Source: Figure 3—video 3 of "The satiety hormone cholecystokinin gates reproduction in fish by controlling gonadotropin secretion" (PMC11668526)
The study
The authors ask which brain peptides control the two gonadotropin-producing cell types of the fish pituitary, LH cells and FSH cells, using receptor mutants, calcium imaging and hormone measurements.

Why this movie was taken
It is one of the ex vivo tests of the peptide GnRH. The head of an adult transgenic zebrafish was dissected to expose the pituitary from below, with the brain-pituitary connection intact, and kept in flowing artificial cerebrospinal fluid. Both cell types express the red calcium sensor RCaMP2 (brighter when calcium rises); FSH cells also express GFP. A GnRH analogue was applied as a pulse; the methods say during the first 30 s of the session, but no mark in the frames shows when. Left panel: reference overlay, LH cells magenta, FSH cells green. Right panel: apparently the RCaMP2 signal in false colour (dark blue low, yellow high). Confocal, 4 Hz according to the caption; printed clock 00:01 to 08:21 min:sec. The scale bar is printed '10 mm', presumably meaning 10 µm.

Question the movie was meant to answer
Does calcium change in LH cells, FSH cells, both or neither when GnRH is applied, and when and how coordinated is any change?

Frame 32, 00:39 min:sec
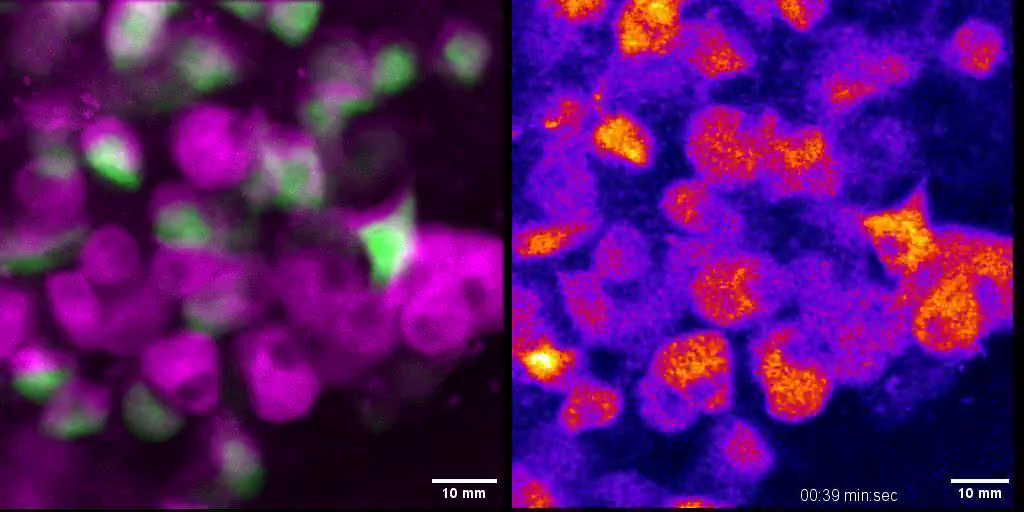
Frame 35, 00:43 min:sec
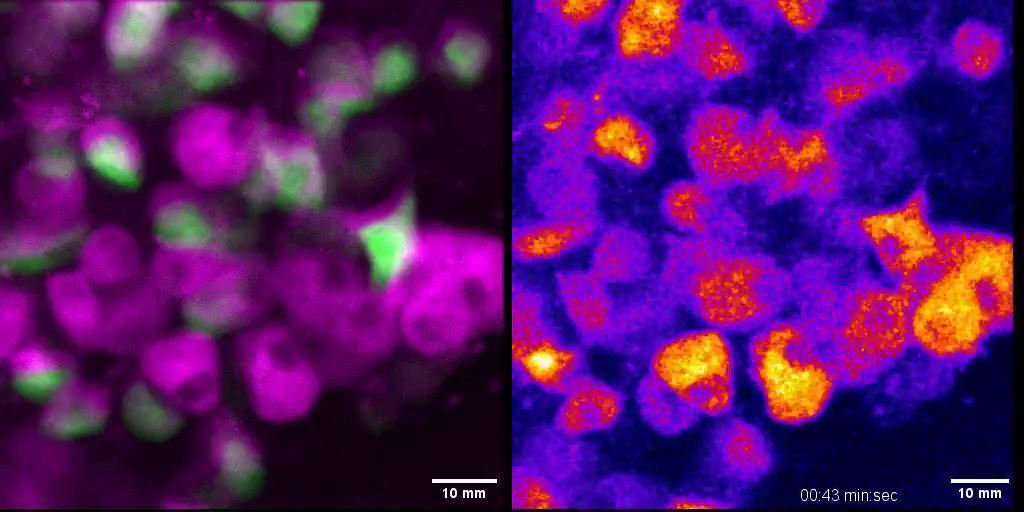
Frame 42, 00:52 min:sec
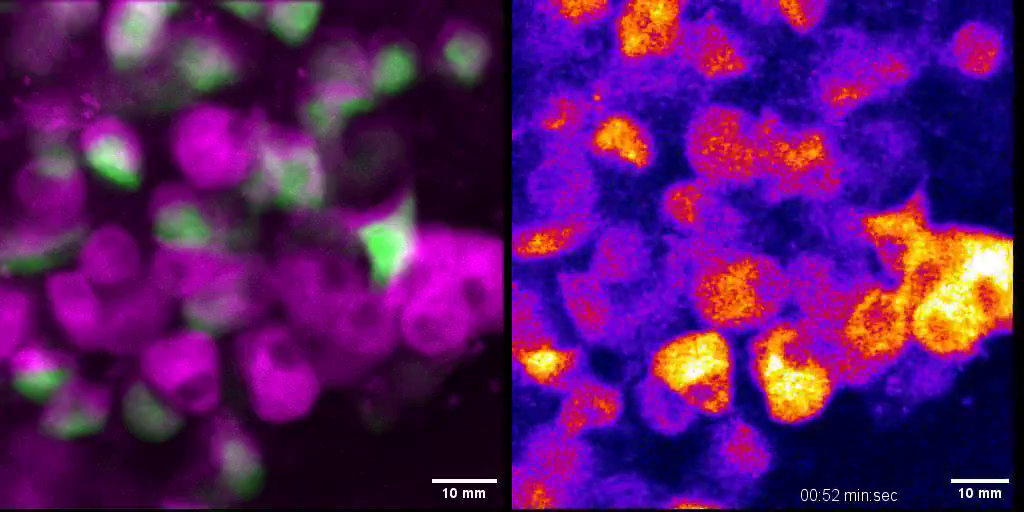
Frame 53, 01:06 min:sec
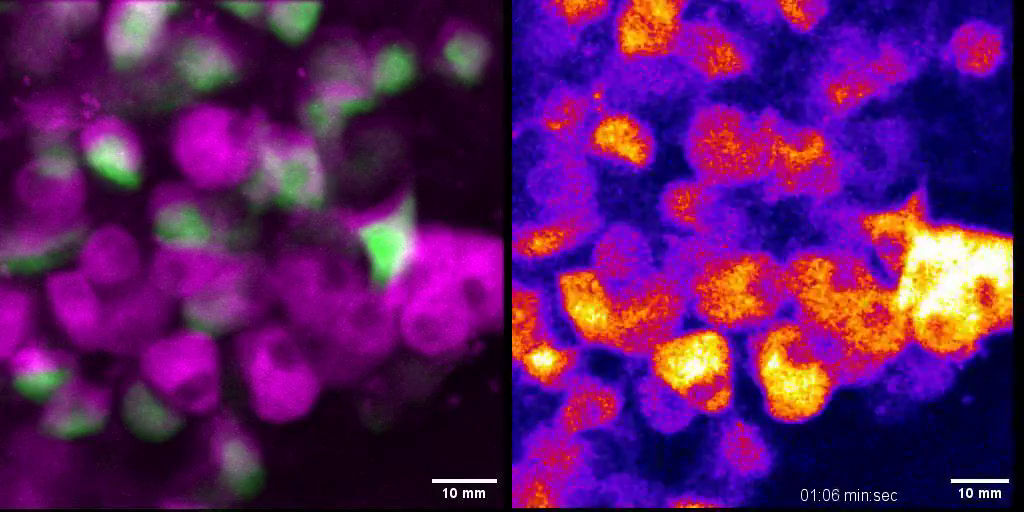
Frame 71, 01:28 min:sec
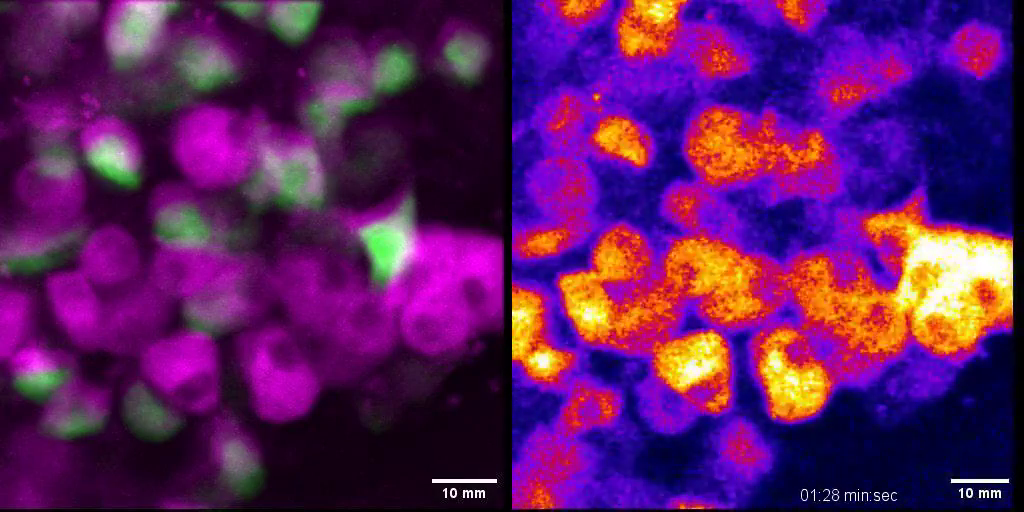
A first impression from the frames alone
A slow, ordered, cell-by-cell recruitment of LH cells moves inward, with touching cells lagging by ten seconds or more. Seen: RCaMP2 rises at the border from about 25 s, in edge LH cells at 36-39 s, in neighbours at 41-60 s, on the far side at 60-66 s, and in the large deep cell at 84-98 s. Earlier notes put the front near 0.7 um/s if the scale bar is 10 um. Known: electrical coupling acts much faster than this, while other work in fish makes gap junctions necessary for much GnRH-evoked LH release. Inference: the delay may be set by peptide penetration, receptor sensitivity or messenger passage between cells. If cells relay the signal, this would be a slow intercellular calcium wave within the LH network rather than a set of independent responses.

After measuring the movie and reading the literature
Hormone cells switch on one by one, inward
When GnRH is added to an exposed fish pituitary, 15 measured LH cells switch on one after another from the open tissue edge inward over about 50 seconds; the order is clearly seen, and slow arrival of the peptide is its likeliest, but untested, cause.

The cause is not tested here: no tracer, blocker or reversed flow was used. What is seen is order. In 15 of 15 measured LH cells of one fish, onset follows position. Five edge cells begin at 38-42 s, three middle cells at 46-54 s, four far-side cells at 61-76 s and three deep or top cells at 87-89 s. Distance to the lower-right edge gives rho 0.92-0.97 over four thresholds, though that edge was picked after seeing the order. None of 5,000 shuffles matched the plane fit. Absolute speed is uncertain twofold because movie and figure label a similar bar 10 and 20 um.

The lag claim holds: 10 of 21 apparently touching pairs differ by 10 s or more. Does contact set the order? Partly it could. Counting contact steps from the edge orders 12 connected cells with rho 0.89, and touching cells have more similar residuals than others. But edge distance does better (0.98, squared error 148 against 559) and contact steps add almost nothing to it. The three deep cells start within 1.3 s of each other with no earlier contact in the plane.

Two other movies bear on this. In the second GnRH movie a front crosses at about 7 um/s, ten times faster, and responding FSH regions share it; of two separated tissue pieces, one fits the schedule within 1.4 s and one is 3.8 s early. Before GnRH, synchronised patches there lag only about 0.1 s, so visible coupling is fast. In one in vivo LH event, where no peptide was added to a bath, there is no directional front (plane R2 0.06-0.11).

I therefore favour peptide arriving from the exposed side, at about 75%. It was hand-injected into a flowing chamber. Against a plain diffusion account, onset is linear in distance and late cells rise as sharply as early ones, so a moving or ramping source and all-or-none cells must be assumed. A slow relay stays possible: blockers nearly abolish GnRH-evoked LH release, and fly fat shows both hormone fronts and gap-junction relays.

The paper says 'calcium wave' in legends but 'synchronized' in Results, using the best correlation over all lags. Its heatmap shows the stagger without comment, and Fig. 5 averages ten cells. What remains new is modest: the measured spatial order, and a warning that this statistic hides delays of tens of seconds.

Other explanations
Slow messenger relay (IP3/Ca2+ or paracrine) between LH cells: about 17%. For: linear distance-time relation, stepwise sharp rises, contact-step rho 0.89, similar residuals in touching cells; gap-junction blockers nearly abolish GnRH-evoked LH release; 2.5 um/s relays exist in fly fat. Against: edge distance beats contact steps, separated deep cells together, tenfold speed difference between two fish, no front in vivo. Contacts outside the plane are unseen.
Electrical coupling as the timer: below 2%; basal lag about 0.1 s.
Random cell latency alone: rejected (0 of 5,000 shuffles), but could give the 5-6 s scatter.
Edge-to-interior gradient of sensitivity: about 5%, untested.
Movement, focus or display artefact: below 1%.

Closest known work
Nearest in kind, opened: PMC11696257 (fly AKH): a peptide front carried by fluid makes tissue-wide calcium waves without gap junctions (about 40 um/s), while local relays need Inx2 (about 2.5 um/s). Same question; there genetically separated and endogenous.
Opened: PMC4815020 (Golan 2016): gap-junction blockers nearly abolish GnRH-evoked LH release in tilapia; zebrafish LH cells dye-coupled (9 of 11). No onset map.
Opened: PMC11668526 (source): same data, says 'wave', plots staggered heatmap.
Opened: PMC3786263 (review): gonadotrophs keep similar latency on repeated GnRH dose; no spatial front.
Search only, not opened: PMC6180170 (liver lobule waves), PMC4834476, PMC11475256.
Left as new: the measured edge-to-interior order in this fish, its contrast with 0.1 s basal synchrony, and that max-lag correlation hides it.

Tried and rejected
Distance-squared diffusion law (fits worse, so counts against my own simplest model). Rise slope against latency (no slowing). Contact-step model (fits worse than edge distance, but well). Image shift as cause (too small); shift near frames 17-21 as puff mark (about 0.2 px, suggestive only). Dating Fig. 3C by its tiny 30 s bar (too coarse). CCK onset map (early spontaneous FSH events confuse it). First in vivo half-rise map gave a wider spread (frames 161-194) from summed colour and included FSH cells; replaced by Fire-inverted onset without GFP+ pixels, which is bright-limited in some cells.

